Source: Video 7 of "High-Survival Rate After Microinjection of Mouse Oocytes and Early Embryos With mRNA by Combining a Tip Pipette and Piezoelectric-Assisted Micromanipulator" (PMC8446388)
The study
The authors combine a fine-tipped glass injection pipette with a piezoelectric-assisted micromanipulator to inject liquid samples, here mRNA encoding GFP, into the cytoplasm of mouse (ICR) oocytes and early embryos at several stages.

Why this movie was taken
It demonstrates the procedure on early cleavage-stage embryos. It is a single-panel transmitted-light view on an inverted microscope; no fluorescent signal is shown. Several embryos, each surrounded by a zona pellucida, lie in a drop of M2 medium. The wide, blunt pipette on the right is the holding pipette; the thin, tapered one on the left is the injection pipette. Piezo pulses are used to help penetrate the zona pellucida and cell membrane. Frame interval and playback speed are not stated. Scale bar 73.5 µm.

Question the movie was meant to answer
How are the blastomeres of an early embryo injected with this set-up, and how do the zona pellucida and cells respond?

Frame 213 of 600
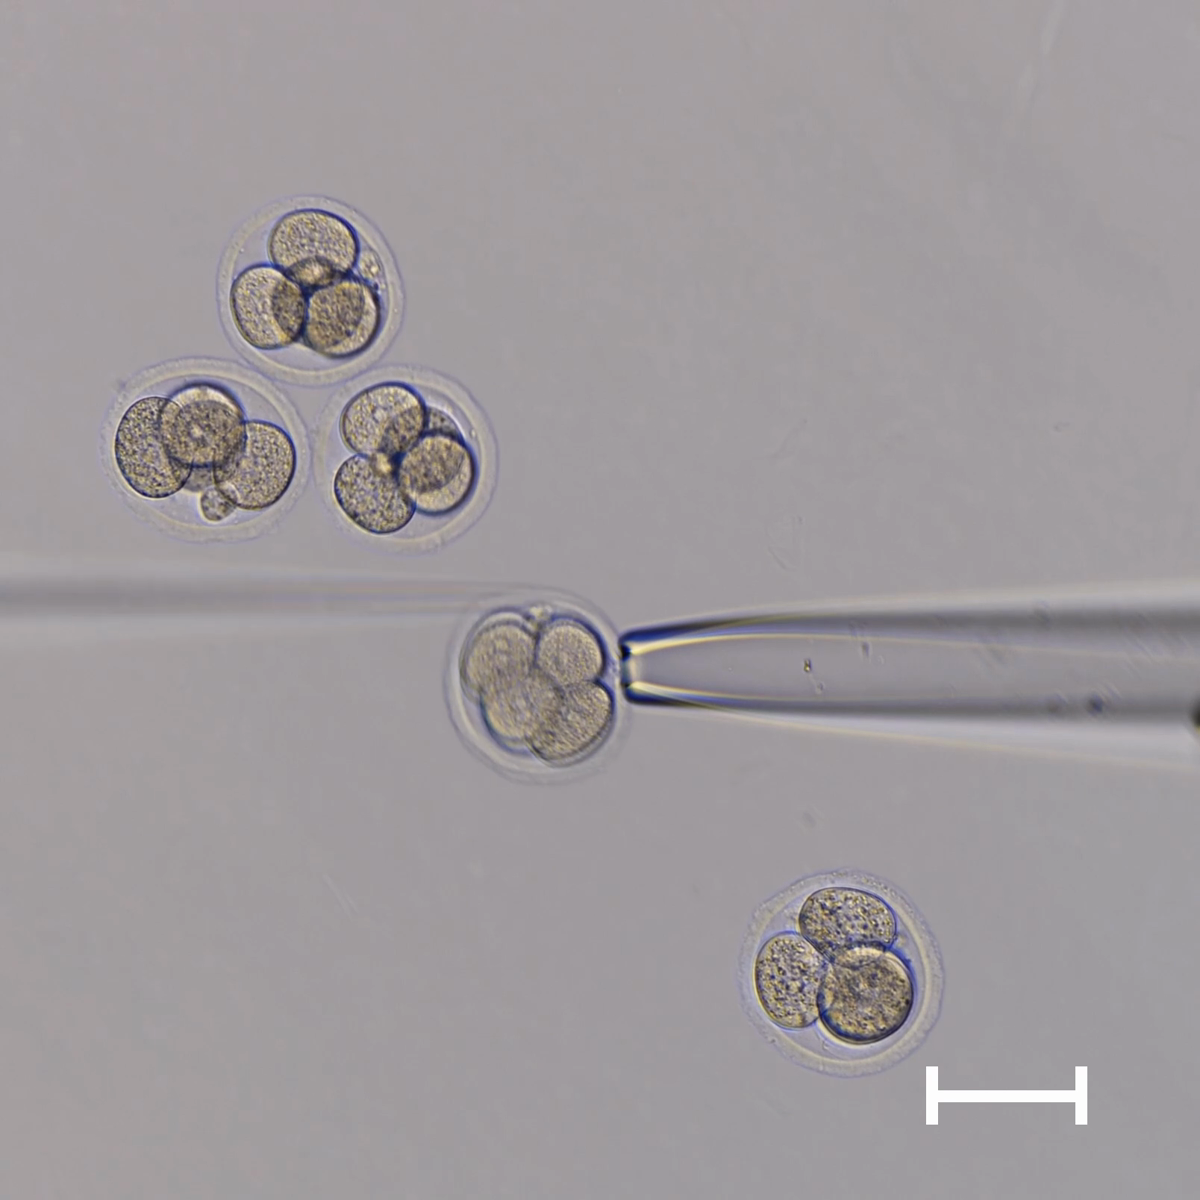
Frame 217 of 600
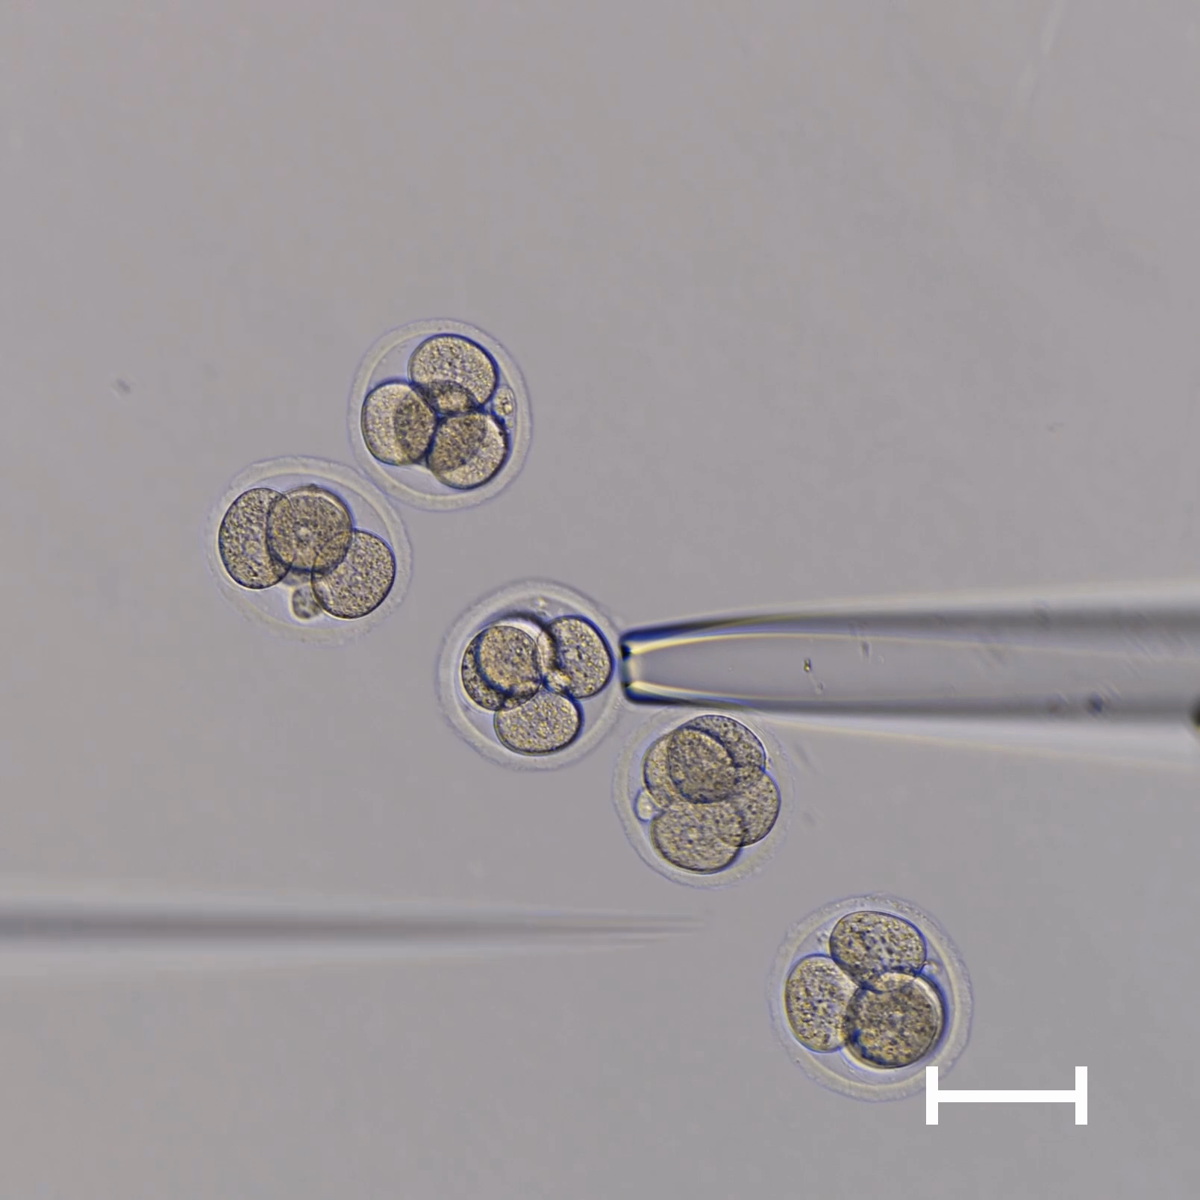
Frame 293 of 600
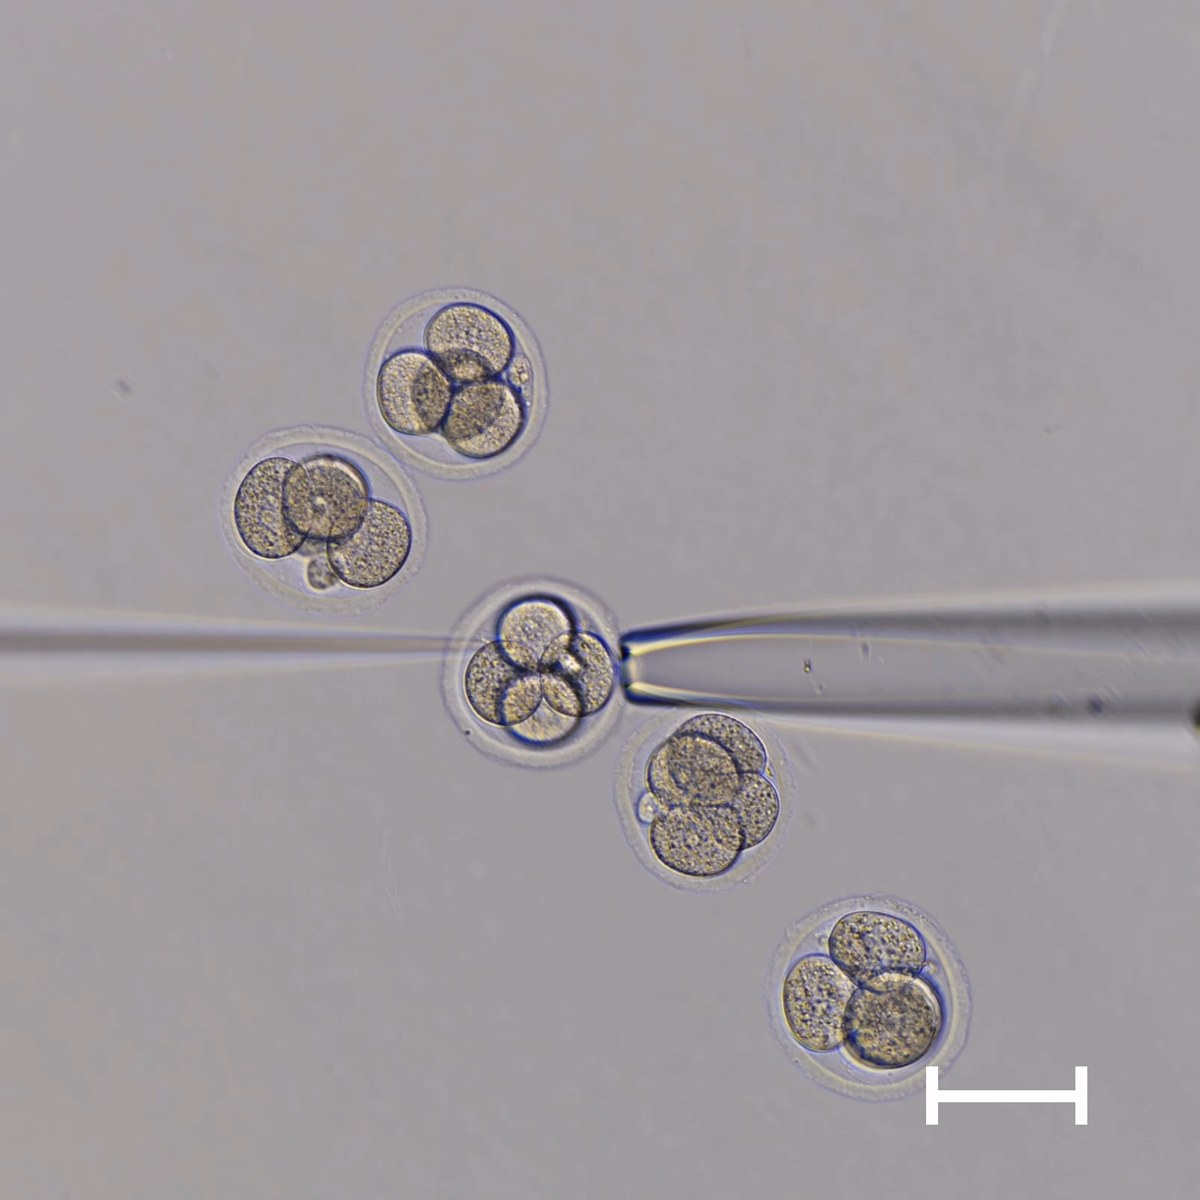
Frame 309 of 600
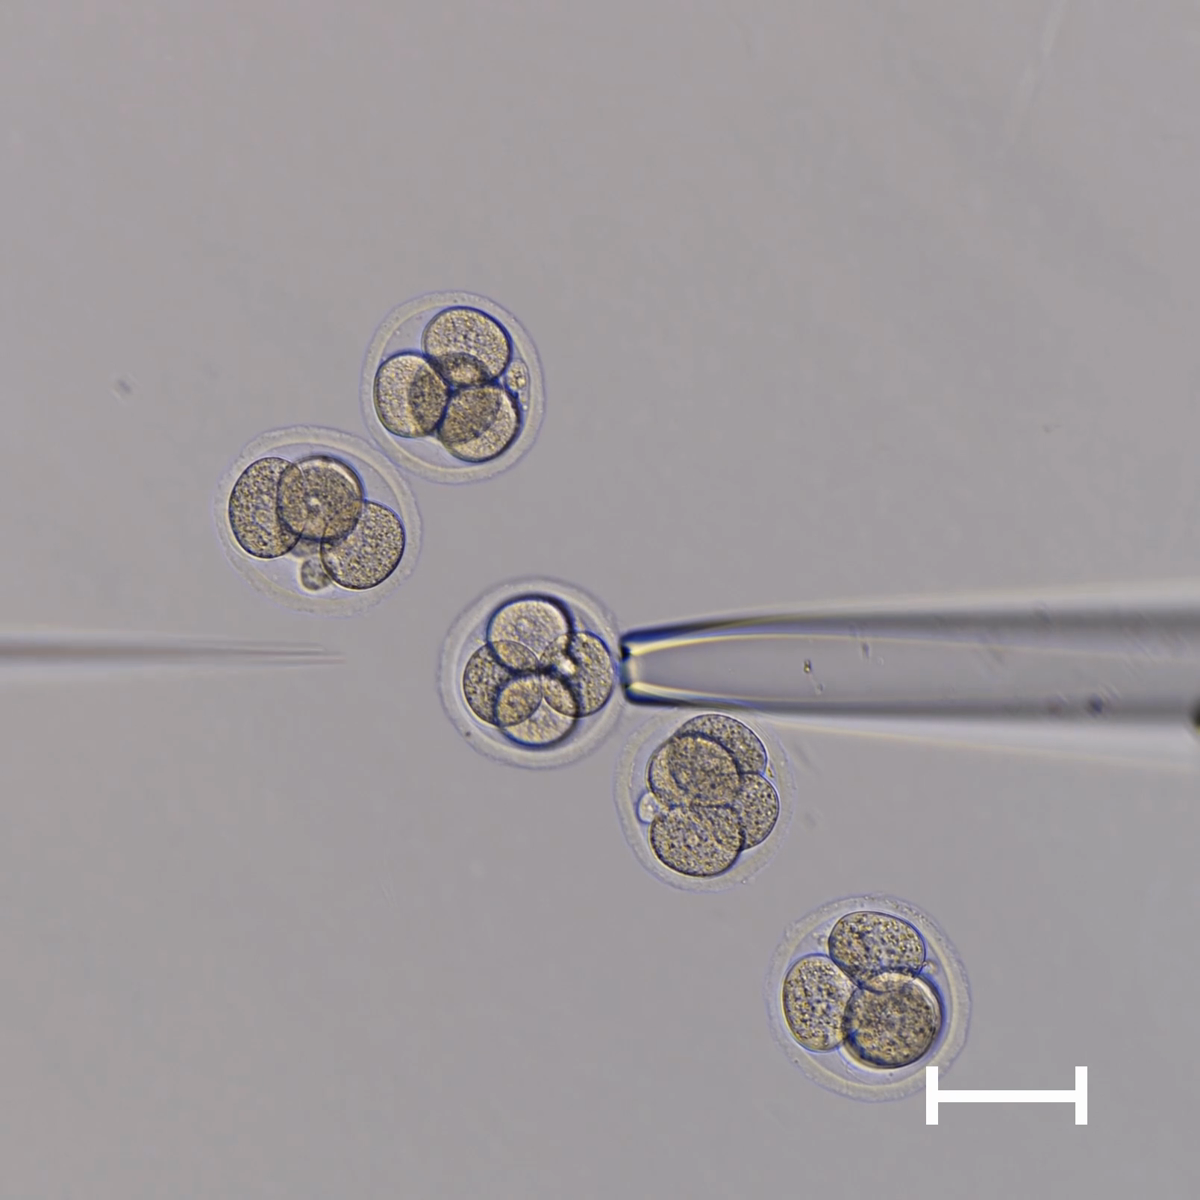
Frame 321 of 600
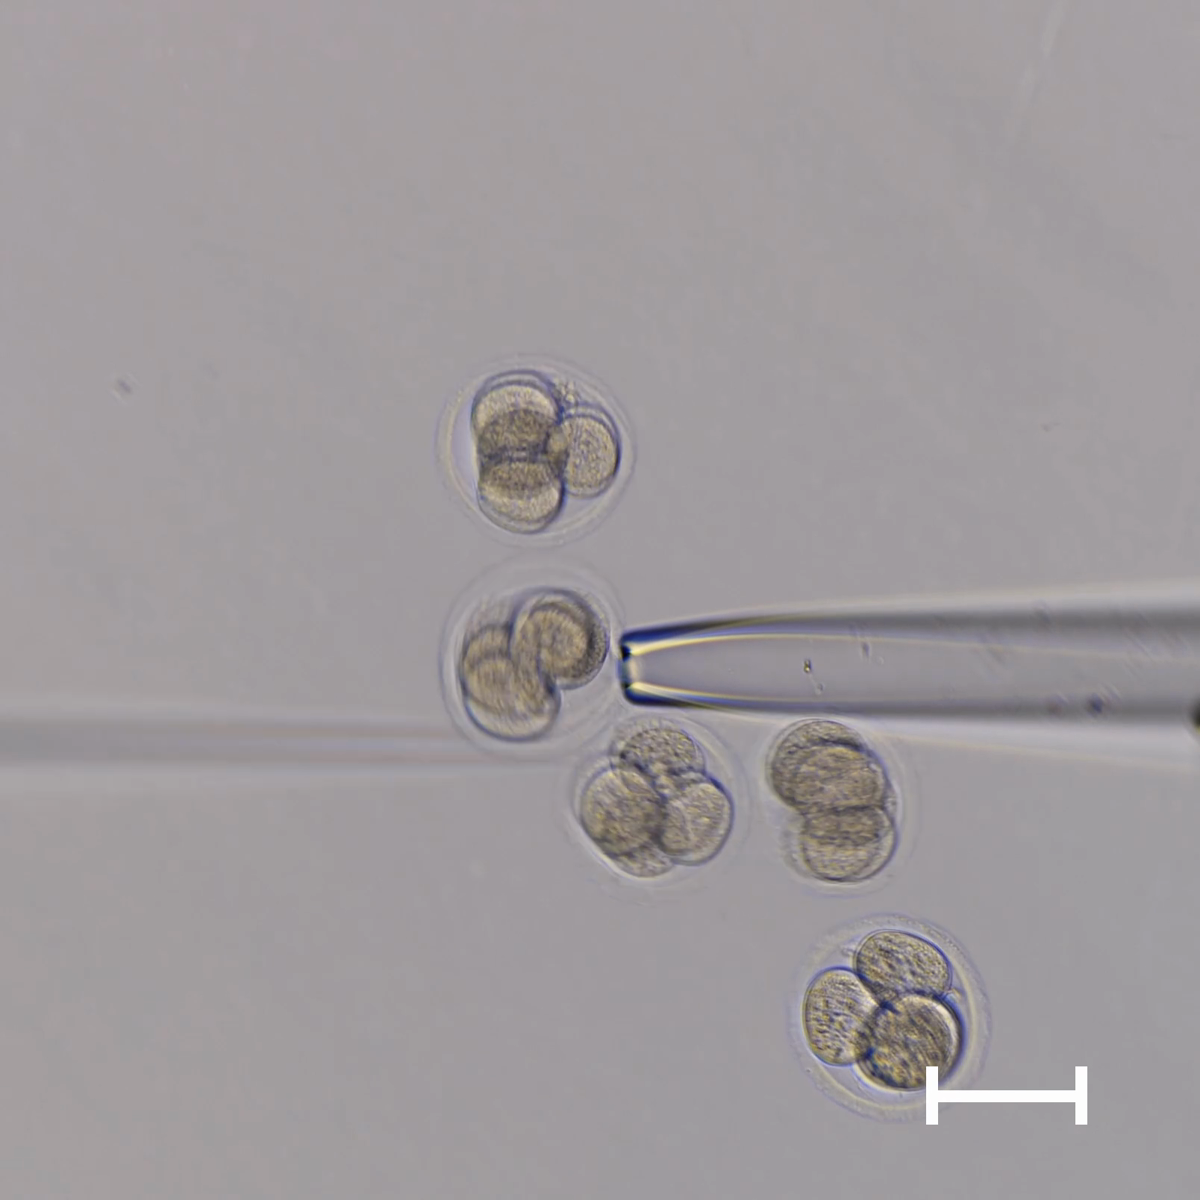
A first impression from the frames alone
Granules rearrange only in the target cell at the instant of recoil. Seen, as recorded in the notes: near frames 201 and 529 the granule pattern of the target cell changes abruptly, with a smoother patch near the nucleus in the second embryo, while neighbouring cells compared keep their pattern. A tilt or focus change should alter several cells together. Inference: liquid probably entered these two cells. The fourth embryo recoiled without a clear rearrangement, so recoil and liquid entry may be separable.

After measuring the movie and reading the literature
Granules jump only in the injected cell
In four of five four-cell mouse embryos, granules in the cell being injected reshuffle abruptly while its neighbours barely change, which is the known sign that the membrane has broken; whether liquid entered these cells was not tested.

A needle pushed into a blastomere first folds the membrane inward; delivery needs that membrane to break. The first reader saw granules rearrange abruptly in the target of embryos 2 and 5, not in neighbours, and inferred that liquid entered. The two tests that would settle liquid entry, a co-injected tracer and a mock puncture without expulsion, cannot be run on these movies.

The rearrangement itself is real. Allowing each cell to shift and deform, the target's pattern correlation fell to 0.74 in embryo 2 and 0.73 in embryo 5 in one frame step while neighbours stayed at 0.99 or above after rounding. Embryo 3, which the reader left out, shows the same (0.74), and embryo 4, said to lack it, shows a smaller one (0.86). That makes four of five. Embryo 1 fell only to 0.93, no more than embryo 2 did earlier while the needle was just pressing (0.91 and 0.93), so it is not counted. Among 509 steps in non-target cells, two stood out from all the others by 0.05 or more, both during whole-embryo jumps. One of these exceeds embryo 4's margin, so embryo 4 rests on its quiet neighbours.

The target shifts back toward the needle at the step in the embryos listed, which fits a membrane giving way. Enlargement would favour liquid entry, but only embryo 3 passes a neighbour check: 8 percent in radius against about 1 percent. In embryo 4 a neighbour's outline grew as much as the target's; in embryo 5 the target grew 15 percent while a neighbour shrank 8 percent, so rotation or fitting error is uncontrolled; embryo 1 grew 1 percent. Elastic recoil without liquid is therefore not excluded in any single embryo.

In Video_6, which shows 2-cell embryos, two of five injections have the target-only change; three do not show it separately from motion. Video_8 matches this file in sampled frames.

The paper, read throughout, gives expulsion at the piezo pulse and judges delivery by GFP. Figure 5 shows mostly one bright cell per 4-cell embryo, supporting delivery in the batch, not in these five embryos. A zygote protocol already gives movement inside the cytoplasm as the sign of success and its absence as an unbroken membrane.

The sign is thus ordinary operator knowledge, here measured against sister cells. Membrane breakage is likely in four embryos; liquid entry is plausible but inferred. The proposed separation of recoil from delivery loses its example.

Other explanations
1. Elastic recoil alone, no liquid. For: the target moves back at the step; swelling fails its control in E4 and E5 and is about 1 percent in E1. Against: E3 swelling with stable neighbours; batch GFP. Not excluded in any single embryo; as the only process in most of E2-E5 about 0.25.
2. Indentation by the needle without breakage. For: target-only drops to 0.91-0.93 in E2 at 182 and 191. This could explain E1 (0.93). Against for E2, E3 and E5: drops to 0.73-0.74. E4 is intermediate. As explanation of the four clear events about 0.05.
3. Tilt or focus change. Against: neighbours at least 0.977 at all four events, whereas real jumps affect all or nearly all cells. About 0.02.
4. Compression or dropped frames. Should not select the target; may exaggerate smoothness for one frame. As sole cause about 0.02.
5. First reader's idea that recoil and liquid entry are separable because E4 lacked rearrangement. The premise fails (E4 0.862); separability is untested.

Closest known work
Nearest, opened at matching passages: PMC6526459, cytoplasmic injection of mouse zygotes. It says to 'look for movement inside the cytoplasm' as the sign that the mix was injected, and lists no movement as 'Oolemma has not been broken'. Same: the cue and its meaning. Differs: zygotes, no uninjected sister cell, no measurement. What is left as new is only the sister-cell-controlled measurement in 4-cell embryos, a technical detail.
PMC3140481, opened at passages: automated zygote injection with calibrated volume; nothing on granule motion in the passages returned.
PMC3334266, abstract opening only, not opened: PIV of cytoplasmic movement in human oocytes during calcium oscillations; related measurement, different cause.

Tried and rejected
Raw frame differences: dominated by whole-embryo motion. Ellipse areas from partial arcs: unstable. Some neighbour outlines in E1 were visibly wrong and not used. My earlier use of swelling in E3, E4 and E5 was withdrawn after the robustness test: the E4 neighbour grows as much as the target and the E5 neighbour shrinks 8 percent. My earlier count of five of five was narrowed to four because E1 is no larger than indentation drops. Video_8 rejected as a replicate. Tracer and mock-puncture tests cannot be run.

